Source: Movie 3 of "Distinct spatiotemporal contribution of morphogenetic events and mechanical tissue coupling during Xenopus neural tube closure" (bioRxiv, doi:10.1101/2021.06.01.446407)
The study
The authors film living frog embryos at neurula stages, while the flat neural plate is turning into the neural tube. They track single cells, and elsewhere in the paper use morpholinos and light-triggered ATP release, to ask what cell behaviours and neighbouring tissues contribute to closure.

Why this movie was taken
It is part of the basic description of cell behaviour in the neural plate of an embryo expressing membrane-GFP (shown in grey), which outlines the cells; no knockdown is mentioned. Left panel: caudal neural plate. Right panel: rostral neural plate. Coloured spots mark individual neuroepithelial cells followed over time; the colours only identify cells and do not report a signal. Confocal imaging, 3 min between frames, 20 frames in the file (about 1 h if every time point is included). No clock or scale bar is visible in the two frames checked, and the direction of the body axes in the panels is not stated.

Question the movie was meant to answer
How do individual cells move and change, if at all, relative to their neighbours in each of the two regions?

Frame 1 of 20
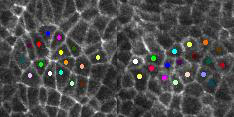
The neural plate is an epithelial sheet that has to narrow, lengthen and fold into a tube while its cells stay attached to one another. Membrane-GFP outlines those cells here, so shared borders show who is next to whom. In frog neurulae generally, two behaviours contribute. In convergent extension, planar-polarised actomyosin shortens some junctions and new ones grow, so cells swap neighbours and the tissue narrows across the midline and lengthens head to tail. In apical constriction, an actomyosin network shrinks the outer cell face, making cells wedge-shaped and bending the sheet. The two leave different traces: intercalation pulls neighbours apart or brings strangers together, whereas constriction shrinks cells in place. Following identified cells in both regions tests which one operates where.

At the start, both regions are continuous epithelia, and each tracked group is a compact patch of mostly adjoining cells, the reference for later rearrangement. The caudal cells vary in size and shape: some tracked cells are narrow and wedge-like, next to larger, elongated untracked neighbours, and membrane signal is strong at several multicellular junctions. The rostral tracked cells look more compact and rounded-polygonal, many smaller than cells around them. Those small faces could reflect constriction already under way, but one frame cannot show that, nor any neighbour exchange.

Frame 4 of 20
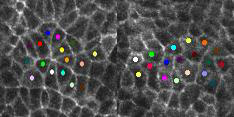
The caudal plate is already beginning to converge. Over about 9 minutes the tracked cells on opposite flanks move toward each other, narrowing the patch by about 6–8%, while its extent at right angles grows by about 4–7%. Patch area is therefore nearly unchanged, which fits early convergent extension better than uniform shrinkage, although the body axes are not stated. Most tracked cells still adjoin the same neighbours, and I see no clear exchange. Several cells, including a narrow one in the middle of the patch, already meet at a bright multicellular junction, a likely place for neighbours to swap. For now, small changes in cell shape and junction length, probably driven by polarised actomyosin, could account for this much deformation.

The rostral patch keeps its width within about 2% and its cell order, and spreads slightly at right angles, by about 4%. Its cells are so far holding their neighbours without drawing together, so nothing yet points to apical constriction there.

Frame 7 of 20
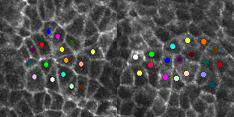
The caudal plate keeps converging and extending, and cells inside the patch now slide past one another. The patch narrows by about 8% in 9 minutes and lengthens by about 6–7%, so its area is nearly conserved, as intercalation predicts. One central cell, whose narrow tip had reached a junction shared with cells across the patch, withdraws along the lengthening direction: its distance from a cell across that junction grows by about 30%. The two cells flanking its tip draw together by about 10%. This is the geometry of a neighbour exchange, probably driven by shrinking polarised junctions, but membrane of the withdrawing cell still appears to lie between the two flankers, so the exchange is not finished.

The rostral cells keep their order and their spacing changes by only 1–3%, with no consistent shrinkage.

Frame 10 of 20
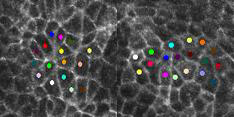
The caudal plate now completes what looks like a first neighbour exchange. The central cell that was withdrawing along the lengthening axis no longer separates its flanking cells: by the end of the interval a single membrane line lies between them where there had been two. One flanker has also come about a quarter closer to a central cell across the patch and now borders it directly. Beside this, the border between two cells stacked along the lengthening axis brightens and shortens. It lies along the narrowing direction, as do the junctions that shrink during intercalation in Xenopus neural plate (PMC6115189), so it is probably contracting.

One flank cell probably divides. It is large and pale at first, then within 3 minutes a new border crosses it and two small compartments fill its former outline; the tracking spot follows the inner one. Its smaller face is therefore not evidence of constriction.

The patch narrows by about 11–13% but lengthens by only 1–2%. That leaves about a 10% loss of area, so some apices may also be shrinking, or the flanks may be tilting as the plate bends.

Rostral cells keep their order; their patch changes by about 1% in width and 3–4% at right angles, too little to establish constriction.

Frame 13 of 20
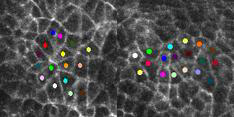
The caudal plate now lengthens about as much as it narrows: the patch loses about 7% of its width and gains about 10% at right angles. This conservation of area points to intercalation as the main driver here. The two cells that recently came into contact keep a single shared membrane, so their exchange holds. Two cells stacked along the lengthening axis separate by about 15%, and the border between them has shortened into a bright bar of membrane-GFP, while two flank cells push inward toward the bar. That is how a shrinking junction, probably under actomyosin tension, would let side neighbours in between, although membrane-GFP does not report tension. Both flanks move inward relative to the central cells.

The rostral patch behaves differently. Its cells keep their order but draw together along both axes, by about 2–3% in width and 6% at right angles. That is the first reasonable sign of apical constriction without intercalation, although increasing tilt of the surface could contribute.

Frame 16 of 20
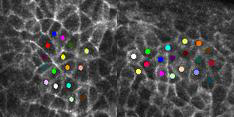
The caudal plate keeps converging and extending, and a second rearrangement is under way. The patch narrows by about 10–12% and lengthens by about 5–6%. Two flank cells move inward, one closing on a midline cell by about 20%, while the two stacked cells on either side of their path separate by another 10% or so. The bright bar that replaced the border of the stacked cells now keeps them apart, and the inward-moving cells reach it from the side. The bar also becomes part of a long, straight membrane line, with one row of cells along each side. Aligned junctions under actomyosin tension probably produce it, although membrane-GFP does not report myosin.

The central cell that withdrew earlier probably divides: its large, tapered face is crossed within 3 minutes by a new border, and two compartments occupy its place. The tracking spot follows one of them, so the sudden halving of its face is not constriction. Patch area falls by about 4–8%, which leaves room for modest apical shrinkage or tilt.

Rostral cells keep their order and continue to draw together slowly, by about 2–3% along each axis, consistent with gradual constriction.

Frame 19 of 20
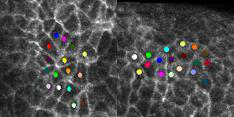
The rostral cells draw together faster, along both axes, while keeping their order. Their patch narrows by about 6–7% and its perpendicular spacing falls by about 9–10% over 9 minutes, so the cells now occupy about 15% less area. Collective apical constriction would do this, with actomyosin probably tightening many apices at once; in Xenopus tropicalis most anterior neural plate cells constrict, gradually, during neurulation (PMC9010020). Increasing tilt of the surface could exaggerate the shrinkage.

The caudal plate instead keeps converging and extending: it narrows by about 9–10% and lengthens by about 5–7%. Its second rearrangement now shows clearly. The two stacked cells that once shared a border are separated by the tips of two flank cells, which meet central cells at a bright multicellular node. The long, straight membrane line kinks around this node, which resembles the rosettes known from frog neural plate (PMC6115189). Near one end of the patch, two side-by-side cells approach by about 20% as the next cell along the lengthening axis moves away. On one flank, two stacked cells separate by about 20%, and the outer one has a rounded outline, possibly in preparation for division.

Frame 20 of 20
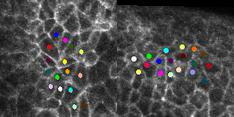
The caudal plate ends the movie still converging and extending. In 3 minutes the patch narrows by about 6–9% and lengthens by about 3%. Two cells that became neighbours earlier press about 10% closer together, while the stacked pair separated by incoming flank cells moves another 7% apart. Flank and central cells still meet at a bright multicellular node, so that rearrangement has not fully resolved into new, separate junctions.

On the other flank, the rounded cell probably divides: membrane now crosses it, leaving a small round compartment on the outer side, and the tracking spot follows the inner compartment. The jump of that spot toward the midline, and part of its separation from the cell stacked beside it, therefore come from division rather than intercalation.

Rostral cells again keep their order, apart from one edge cell that shifts slightly outward. Spacing falls by about 6–7% at right angles to the patch's long axis, while its width barely changes. Apical constriction remains plausible, but tilt could account for shortening along one axis. The approach of the dark margin beside the patch matches a shift of the panel, so it does not itself show bending.

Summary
The neural plate reshapes as a continuous epithelium, but its two regions do so differently. Over about 57 minutes, the caudal plate converges and extends. The tracked patch shrinks to roughly half its starting width and lengthens by about 40–45%, with a net loss of about a quarter of its projected area. A central cell withdraws from about 18 minutes (frame 7), and the cells on either side of it share a border by about 27 minutes (frame 10). The border between two stacked cells brightens and shortens from about 21 minutes (frame 8), and flank cells have moved in between them by 45–54 minutes (frames 16–19). Polarised actomyosin probably drives this. Three tracked caudal cells also probably divide, between frames 7 and 8, 13 and 14, and 19 and 20.

The rostral cells keep their order throughout. Their patch spreads about 5% at right angles to its long axis by frame 7, then draws together, slowly at first and faster after frame 16. It ends about 11–14% narrower and 13–21% shorter at right angles. Collective apical constriction fits, but tilt could contribute.

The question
Answered for cell rearrangement, partly for cell shape. Caudal cells exchange neighbours in an oriented way. One flank cell gains a border with a central cell that was about twice as far away at the start. Two stacked cells that shared a border in frame 1 are about 50% farther apart in frame 20, with two flank cells between them. Borders are blurred, so the exact moment of each exchange is uncertain. Rostral cells keep their neighbours (frames 1–20) and become more closely packed. Approximate outlines suggest that a typical projected rostral face shrinks by about 30% after frame 7, consistent with apical constriction. Caudal faces change unevenly: some shrink by about a quarter and others hardly at all. Sudden halving of caudal faces marks probable divisions, not constriction.

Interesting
1. A shortening caudal border becomes a bright bar, joins a long line and then kinks around a multicellular node (frames 8–20) while flank cells move in. Shrinking junctions aligned across the midline and rosettes are known from Xenopus neural plate (PMC6115189), so this could be a contractile cable feeding a rosette. Confidence is moderate, because tension is not reported. Imaging myosin with a junction marker and cutting the line with a laser would test it.

2. Rostral contraction is delayed and then accelerates: perpendicular spacing rises about 5% by frame 7, then falls about 25% from that peak. In Xenopus tropicalis most anterior cells constrict gradually (PMC9010020). Neighbouring tissue might first stretch the plate, or curvature might change the projection. Confidence is low to moderate. Three-dimensional segmentation with apical actin would separate these.

3. Caudal cells divide while the plate intercalates, so the sheet converges despite cells rounding up and splitting. Division might loosen junctions and ease rearrangement, or simply proceed alongside it. Confidence is moderate for the divisions and low for any role. Nuclear and membrane labels with a division block would test this.

4. Caudal projected area falls, but whether apices constrict during intercalation is uncertain. In Xenopus tropicalis posterior constriction begins very late and only some cells constrict (PMC9010020), so tilt is a serious alternative. Confidence is low. Measuring true surface area per cell, with mosaic loss of Shroom3, would separate them.

